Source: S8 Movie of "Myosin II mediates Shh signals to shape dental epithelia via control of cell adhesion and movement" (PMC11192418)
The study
The authors use cultured mandible tissue and mouse genetics to test what non-muscle myosin II and Shh signalling do in the epithelium of the embryonic mouse incisor as it invaginates into the mesenchyme.

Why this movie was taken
It is the vehicle control (ethanol) for drug-treated slices. Sagittal mandible slices, E13.0 in the text, were incubated for 3 h before two-photon live imaging. Membranes carry the mTmG reporter: green (membrane GFP) where Cre has recombined, here driven in epithelium by K14-CreER (genotype inferred from the methods); red (membrane tdTomato) where there has been no Cre activity. Dots and lines are manually tracked basal and suprabasal cells of the posterior epithelium; colour gives each cell's displacement, 0 (blue) to 30 µm (red). Single panel. Other figures put anterior to the left; not stated for this movie. Stacks every 5 min; printed clock 00:00 to 04:55 (h:min). Scale bar 20 µm.

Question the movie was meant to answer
How do the tracked posterior epithelial cells move, if at all, in a control incisor bud, and does the shape of the epithelium change meanwhile?

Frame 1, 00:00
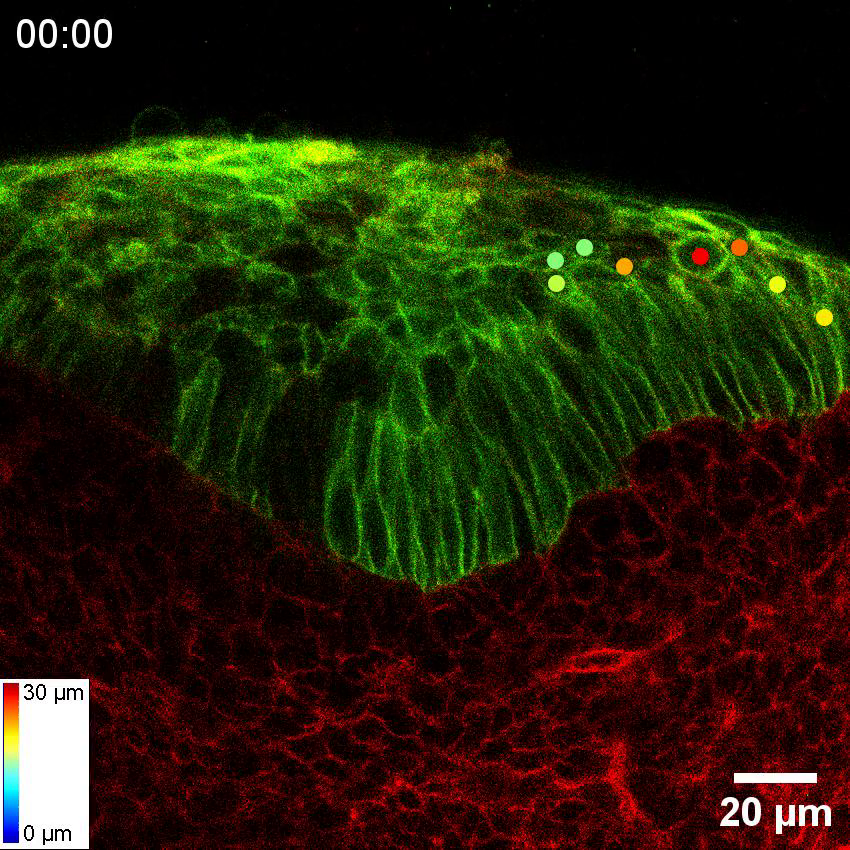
The embryonic incisor bud is at the invagination stage: the oral epithelium has thickened to roughly 110 µm and pushed a wedge about 50 µm into the jaw mesenchyme, measured from the flanks beside it. Membrane GFP marks the recombined epithelium, and tdTomato outlines the unrecombined mesenchymal cells, so the sharp switch between them traces the tissue interface, where a basement membrane is expected but not labelled.

Tall, narrow basal cells stand on that interface. Above them lie rounder suprabasal cells, then flattened surface cells, probably periderm. On the posterior flank (assuming anterior is left, as in the other figures), the basal cells tilt with their apical ends toward the bud centre, a geometry compatible with directed pulling or crowding, though one frame cannot distinguish these. In molar placodes, inward-leaning shoulder cells of this kind anchor a contractile suprabasal layer to the basal lamina (PMC4784948).

Invagination can draw on proliferation, apical constriction, and cell intercalation or migration. Actomyosin tension and Shh signalling are the study's candidate regulators. This ethanol control asks what posterior cells do without drug.

No movement is visible yet. The eight tracked positions lie in the upper epithelium, and their displacement colours are already well above zero, so they presumably encode whole-track values: from about 15 µm up to the top of the 30 µm scale, where larger values would saturate. The highest belongs to a large, rounded suprabasal cell near the surface. Direction, and whether cells move relative to their neighbours or with the whole tissue, remain to be seen.

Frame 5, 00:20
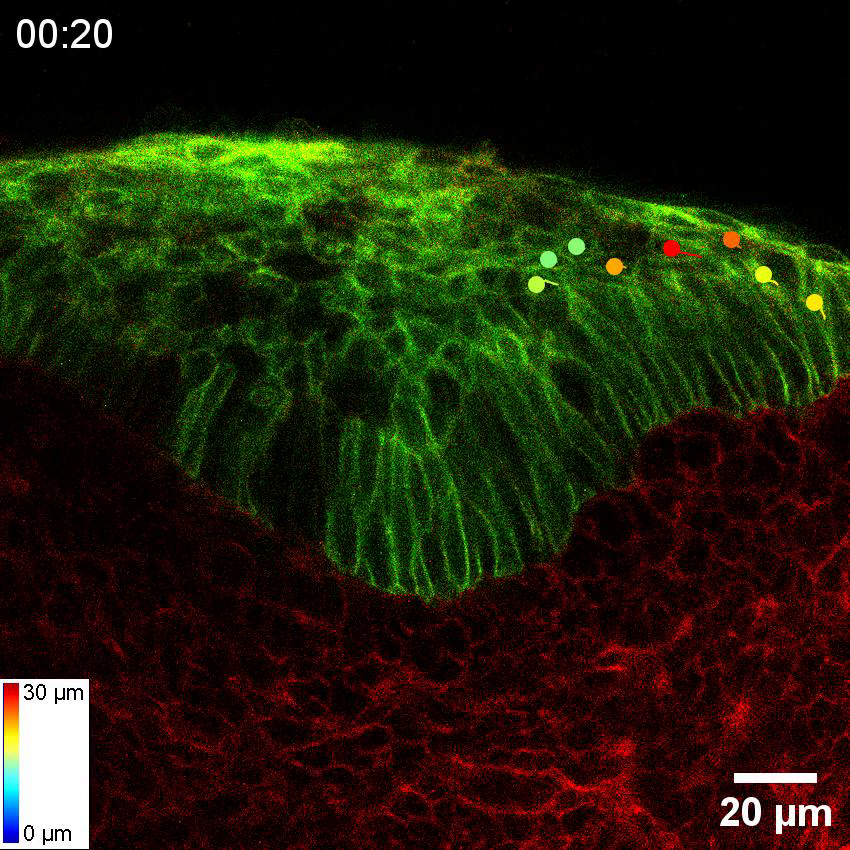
The posterior epithelial cells are already moving toward the bud centre. All eight tracked cells shift that way in 20 min, by roughly 2 to 7 µm, and the two farthest from the centre also rise along the curve of the dome. The invagination tip, core, anterior cells and posterior mesenchyme do not move inward with them, so whole-slice drift is an unlikely explanation.

The cells do not move as a rigid sheet. The rounded suprabasal cell goes farthest, mostly in the first 10 min, closing on the cell ahead while the one behind lags. Its round outline also fades, so it may have changed shape or left the optical plane; no division is visible. Such relative motion suggests that cells are sliding past one another, perhaps under actomyosin-driven pulling or migration, although crowding from behind remains possible.

The tip and core lie about 3 µm deeper, but the anterior basal cells and the mesenchyme beside them sink by a similar amount, so a shift of the tissue or optical plane explains this better than invagination. Under the posterior shoulder the interface rises by 2 to 3 µm. The bud otherwise keeps nearly the same shape, so movement precedes any clear deepening. Each cell's displacement colour stays constant, supporting the whole-track reading.

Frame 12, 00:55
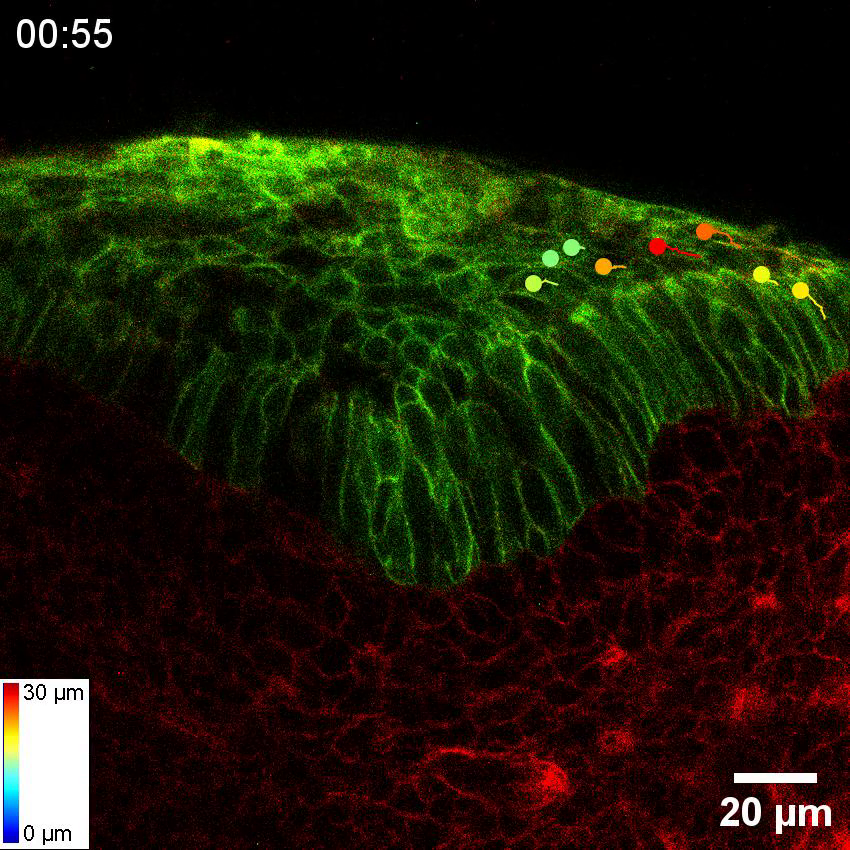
The posterior cells keep streaming toward the bud centre, but unevenly. The cell nearest the surface, which lagged earlier, now travels farthest (about 7 µm, mostly in the first 10 min), closing on the rounded suprabasal cell, which slows to 3 to 4 µm. The rearmost cell advances about 4 µm along the dome, while the three tracked cells nearest the centre move about 1 µm or less. Cells behind are therefore catching up with stalled cells ahead, so the group is compacting.

This start-and-stop pattern fits cells shifting past neighbours, perhaps through actomyosin-driven junction remodelling or protrusion. Converging on slow leaders would also suit pushing from behind, so the motor remains unresolved.

The bud does not deepen: its tip looks narrower and, if anything, slightly shallower. The posterior interface lies up to about 13 µm farther from the centre in places, but mesenchymal profiles change too, so a shifted optical plane could explain both.

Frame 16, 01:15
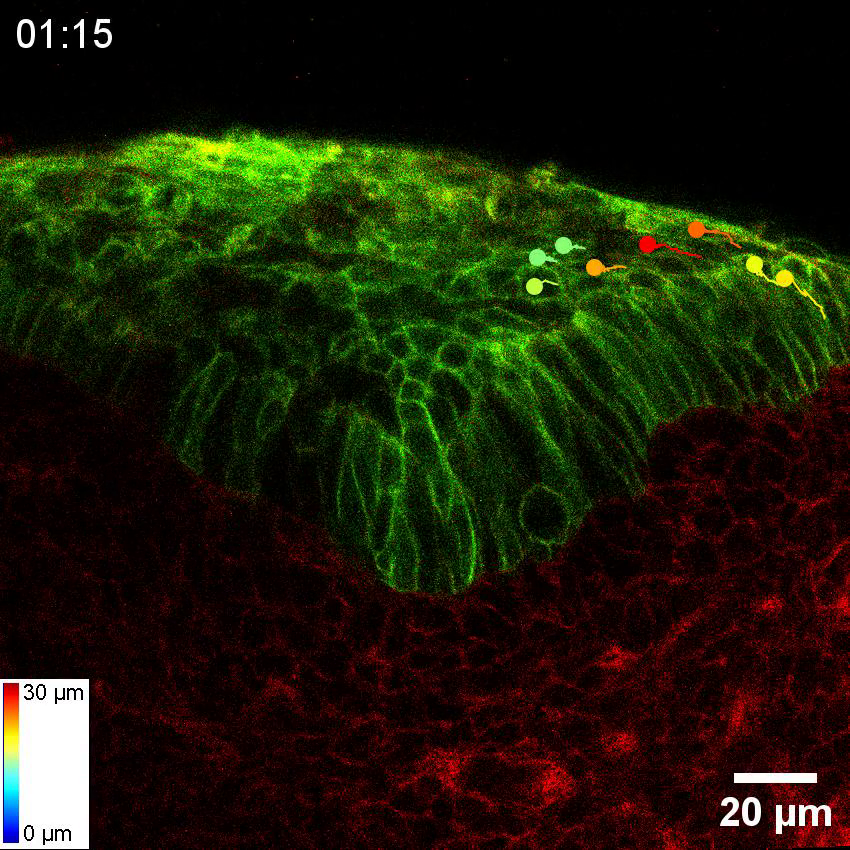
The posterior cells still converge on the bud centre, more slowly and with a change of pace-setters. The rearmost cell moves farthest (nearly 5 µm, mostly in the first 5 min) and closes on its neighbour. Near the front, one of the three formerly stalled cells resumes and travels about 3 µm, while the cell beneath it stays put, so the upper cell slides almost directly over it. The others advance about 2 to 3 µm. This shear between close neighbours strengthens the case for cell rearrangement, and shows that the leaders were pausing rather than permanently blocked. It does not reveal which cells generate force.

Two posterior basal-layer cells round up. Near the tip, an elongated cell swells and becomes about 12 µm across by 01:05, staying round. High on the flank, beneath the rear tracked cells, another rounds to about 11 to 12 µm from 01:00. Both are probably entering mitosis; a basal cell in another movie of this study rounds to a similar size before dividing. No division is visible here, and a passing change in optical section could exaggerate the rounding. The bud shows no clear deepening and the posterior interface holds its position.

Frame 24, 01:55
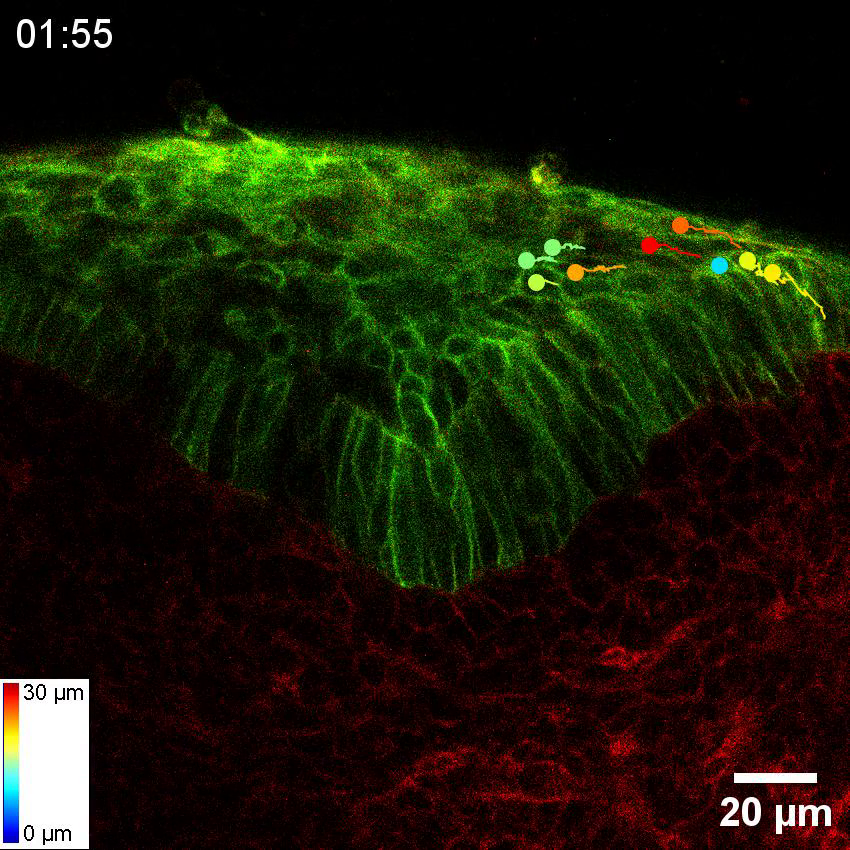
The posterior cells still move toward the bud centre, but more slowly and with rearrangement. Three front cells advance about 3 to 5 µm in 40 min, while the lower one beside them makes no forward progress. The rounded suprabasal cell behind them, the fastest earlier, stalls, so the gap to the cell ahead widens from roughly 14 to 19 µm even as the surface cell closes on it. Simple pushing by that tracked follower cannot explain the front cell's advance. Pulling, its own motility or pressure from untracked neighbours could. Compaction is therefore local rather than group-wide. A ninth cell, tracked from 01:30, has barely moved.

The rounded basal-layer cell near the tip stays round: its outline fades at 01:35 to 01:40, is sharp again at 01:45 and is faint by 01:55. A cell that returns intact has not divided in between, so its disappearances report a wandering optical plane. The rounded cell high on the posterior flank loses its outline by about 01:30, and an oval cell lies in the apical part of the flank nearer the bud core from 01:25 to 01:40. All may be mitotic, but no daughters are visible. The posterior interface smooths slightly, yet the tip does not deepen.

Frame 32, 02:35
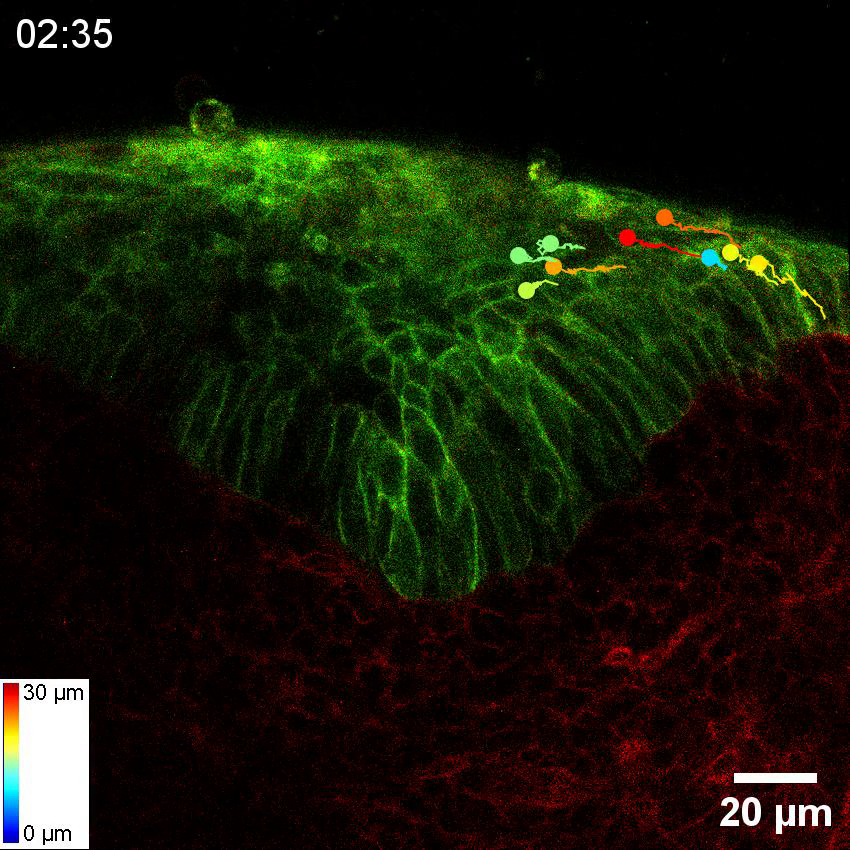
The posterior cells have regained pace toward the bud centre. The rounded suprabasal cell, stalled before, travels about 5 to 6 µm, matched by the front cell ahead of it, so their gap holds near 19 µm. Cells nearer the surface and at the rear follow by 4 to 5 µm.

Rearrangement continues at the front. The trailing front cell slips beneath its upper neighbour, which advances about 3 µm and then falls back at the end. The lower cell that had made no progress now moves about 3 µm, inward and slightly deeper. Stalling is thus temporary, which fits intermittent, probably actomyosin-dependent neighbour exchange, but the force source is still unseen.

The posterior shoulder begins to thin: its mesenchymal interface rises by about 4 to 5 µm, mostly by 02:10, and the earlier step in the flank becomes an even slope. The tip is only about 2 µm deeper, within the shift a changed optical plane could cause.

Near the tip, a small round cell, about 8 to 9 µm wide, appears at 02:15 where the 12 µm round cell was lost, and turns oval by 02:35. It could be a daughter, the same cell cut off-centre, or a neighbour, because the division itself was not seen. High on the flank another cell, about 10 µm wide, is round from 02:00 to 02:10, then lost.

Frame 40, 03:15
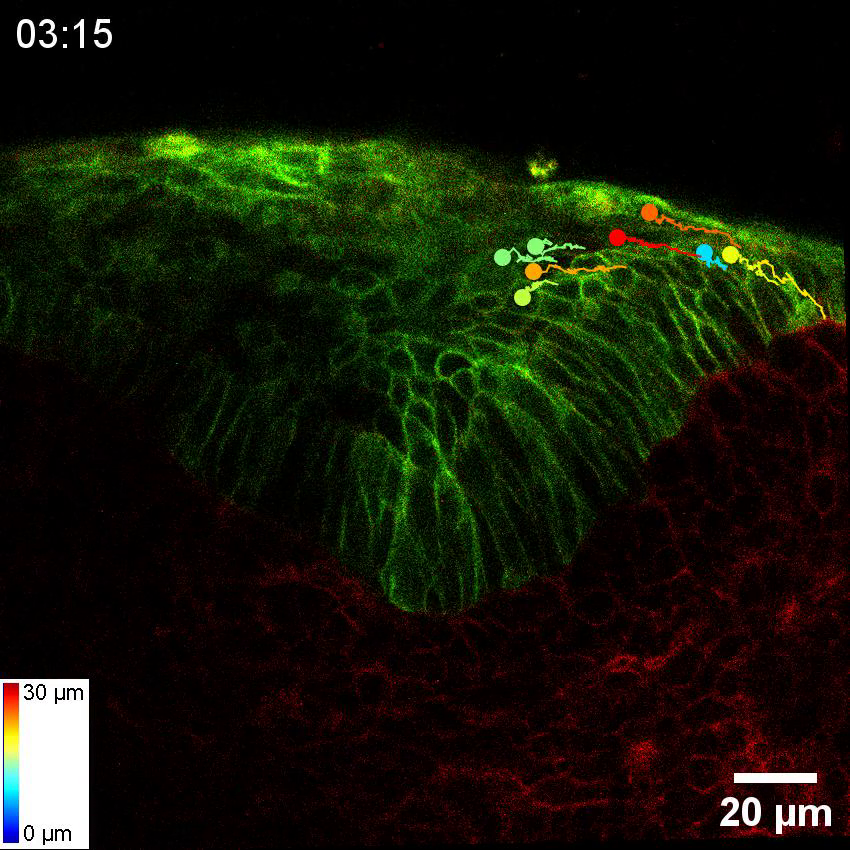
The posterior cells pause, then advance again. Most barely progress or slip back slightly until 03:00. By 03:15 the trailing front cell, the surface cell and the rounded suprabasal cell have moved about 2 to 5 µm toward the bud centre. The foremost cell does the reverse, moving about 3 µm early and then slowing, and its upper neighbour also regains ground early, so the group is not moving as one sheet.

At the front, the trailing cell draws level beneath its upper neighbour while the lowest cell turns deeper by about 2 µm. This fits continued neighbour exchange, perhaps driven by intermittent actomyosin contraction. Farther back, the rearmost cell's track ends after 02:35, and the cell ahead of it makes no net advance.

The posterior shoulder thins by a further 5 µm or so as the interface beneath it rises. The tip lies about 3 µm deeper by 03:15, coinciding with the late surge. Real deepening is possible, but cell profiles there change too, so a shifted optical plane remains plausible.

The oval basal cell near the tip appears to lengthen by 02:45 and taper toward the interface before it is lost among columnar profiles. In another movie of this study a basal daughter re-extends to the basement membrane through similar shapes, so this may be re-entry after division, although no sister is identified.

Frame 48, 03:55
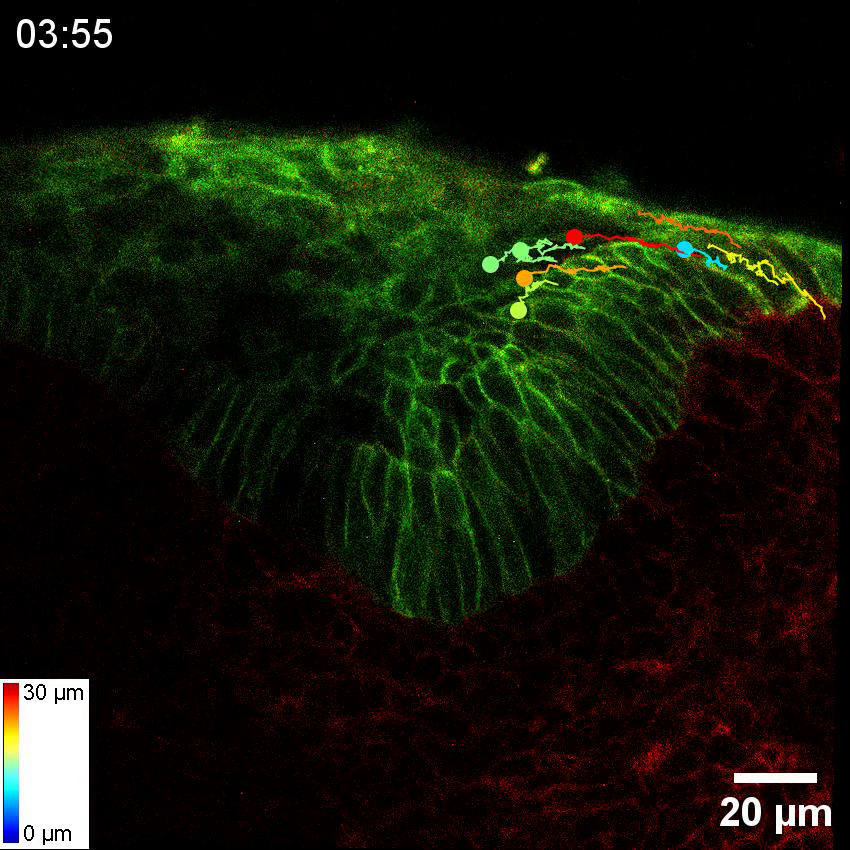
The posterior cells surge toward the bud centre, and the whole tracked group now takes part. The rounded suprabasal cell travels about 10 µm, fastest from 03:20 to 03:30, and closes its gap to the upper front cell from about 20 to 13 µm. The late-tracked rear cell, slow at first, advances nearly 5 µm. The four front cells move about 3 to 4 µm, now turning deeper as well as inward, and the lowest moves mainly downward. This is the clearest sign so far of cells feeding into the bud, perhaps by actomyosin-dependent rearrangement. The surface and rear tracks end after 03:25 and 03:40, so those cells' later paths are unknown.

Tissue shape changes too. The upper posterior interface shifts inward and toward the surface by roughly 8 to 9 µm, while the lower flank bulges outward by about 3 to 6 µm, so the flank steepens by pivoting rather than by the whole bud narrowing. The tip deepens about 2 to 3 µm. These gradual changes fit cells leaving the thinning shoulder and filling a rounder lower bud, or mesenchyme pushing up beneath the shoulder. Mesenchymal profiles also change, so a focal shift may contribute.

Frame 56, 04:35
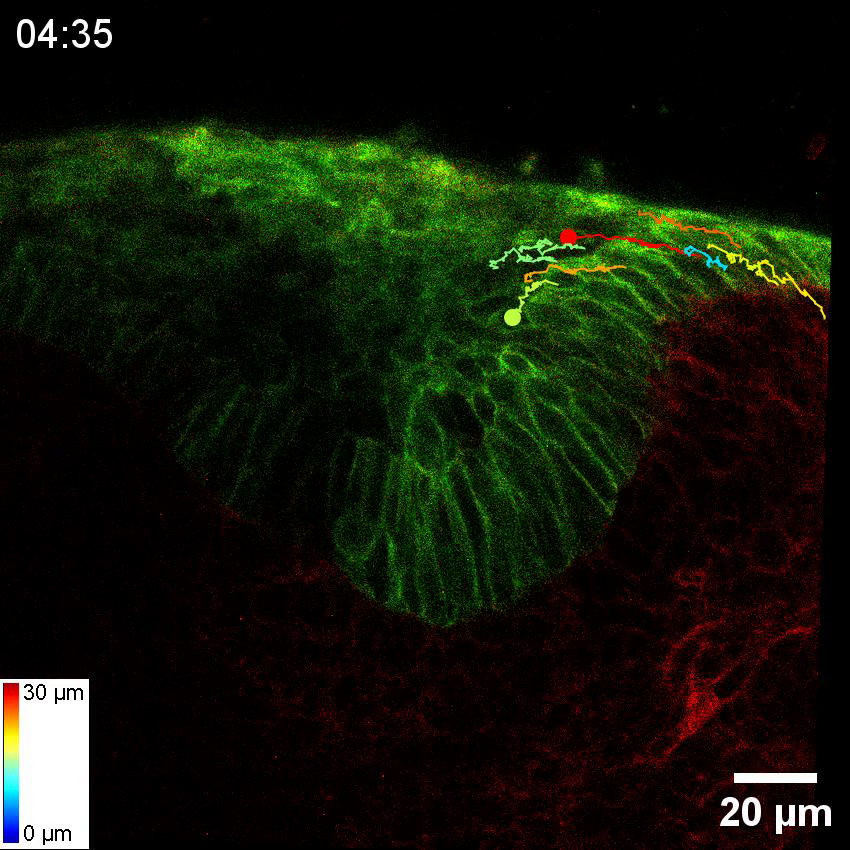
The inward flow of posterior cells slows, while the upper flank beneath them keeps moving inward. The rounded suprabasal cell creeps only 1 to 2 µm farther toward the bud centre after its earlier surge. The lowest front cell turns about 2 to 3 µm deeper and inward by 04:20, then wavers without further gain. The late-tracked rear cell slips back about 2 µm by 04:20. The other three front tracks end one by one from 04:05 to 04:15, and the rear track at 04:20, so group behaviour can no longer be judged.

The upper posterior interface moves inward by roughly 6 to 8 µm, but the lower flank and the tip's depth hold. The junction between shoulder and bud is therefore narrowing without measurable deepening, perhaps by basal cell rearrangement or tissue tension. However, a branched mesenchymal cell and larger core-cell profiles come into view, so a shifted plane may contribute.

A round basal-layer cell, about 9 to 11 µm wide, appears on the anterior side of the tip by 04:30. It is possibly mitotic; no daughters are visible.

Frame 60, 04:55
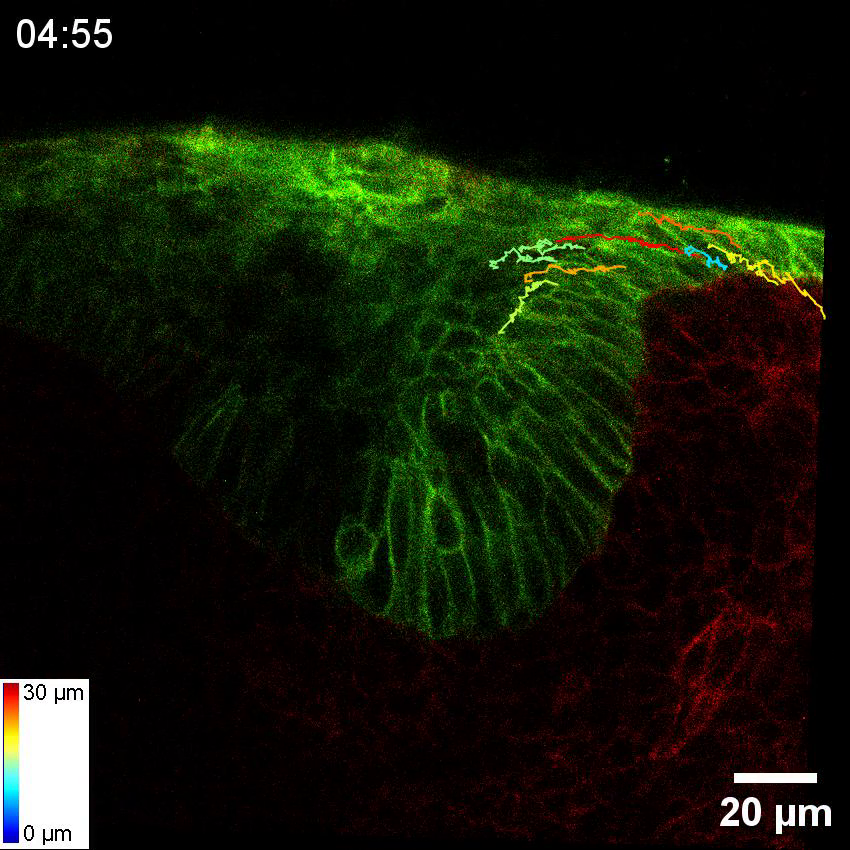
The last two tracked posterior cells continue into the bud while its upper flank moves inward, its lower flank bulges and its tip deepens. The lowest front cell resumes, moving about 5 µm deeper and inward by 04:45, then drifts back slightly. The rounded suprabasal cell pauses, then advances about 3 µm by 04:50, after which both tracks end. Their different timing again suggests cells slipping past neighbours, probably with actomyosin remodelling their contacts; the force source remains unseen.

The upper posterior interface shifts about 5 µm inward, the lower flank moves outward by about 2 to 7 µm, and the tip deepens about 3 µm, mostly by 04:45. The branched mesenchymal cell's body fades, however, so a focal shift may exaggerate this.

The round cell anterior to the tip persists without dividing and may be mitotic. By 04:50 a teardrop-shaped cell with a flat base, ending short of the interface, appears among the columnar tip cells. A basal daughter in another movie of this study takes this shape after division, but here it could equally be a cell leaving the basal layer or newly in the plane.

Over five hours, the control bud thus shows sustained, uneven inward cell flow alongside a thinning posterior shoulder, a steeper flank and modest, late deepening. This association does not show that the flow causes the shape change.

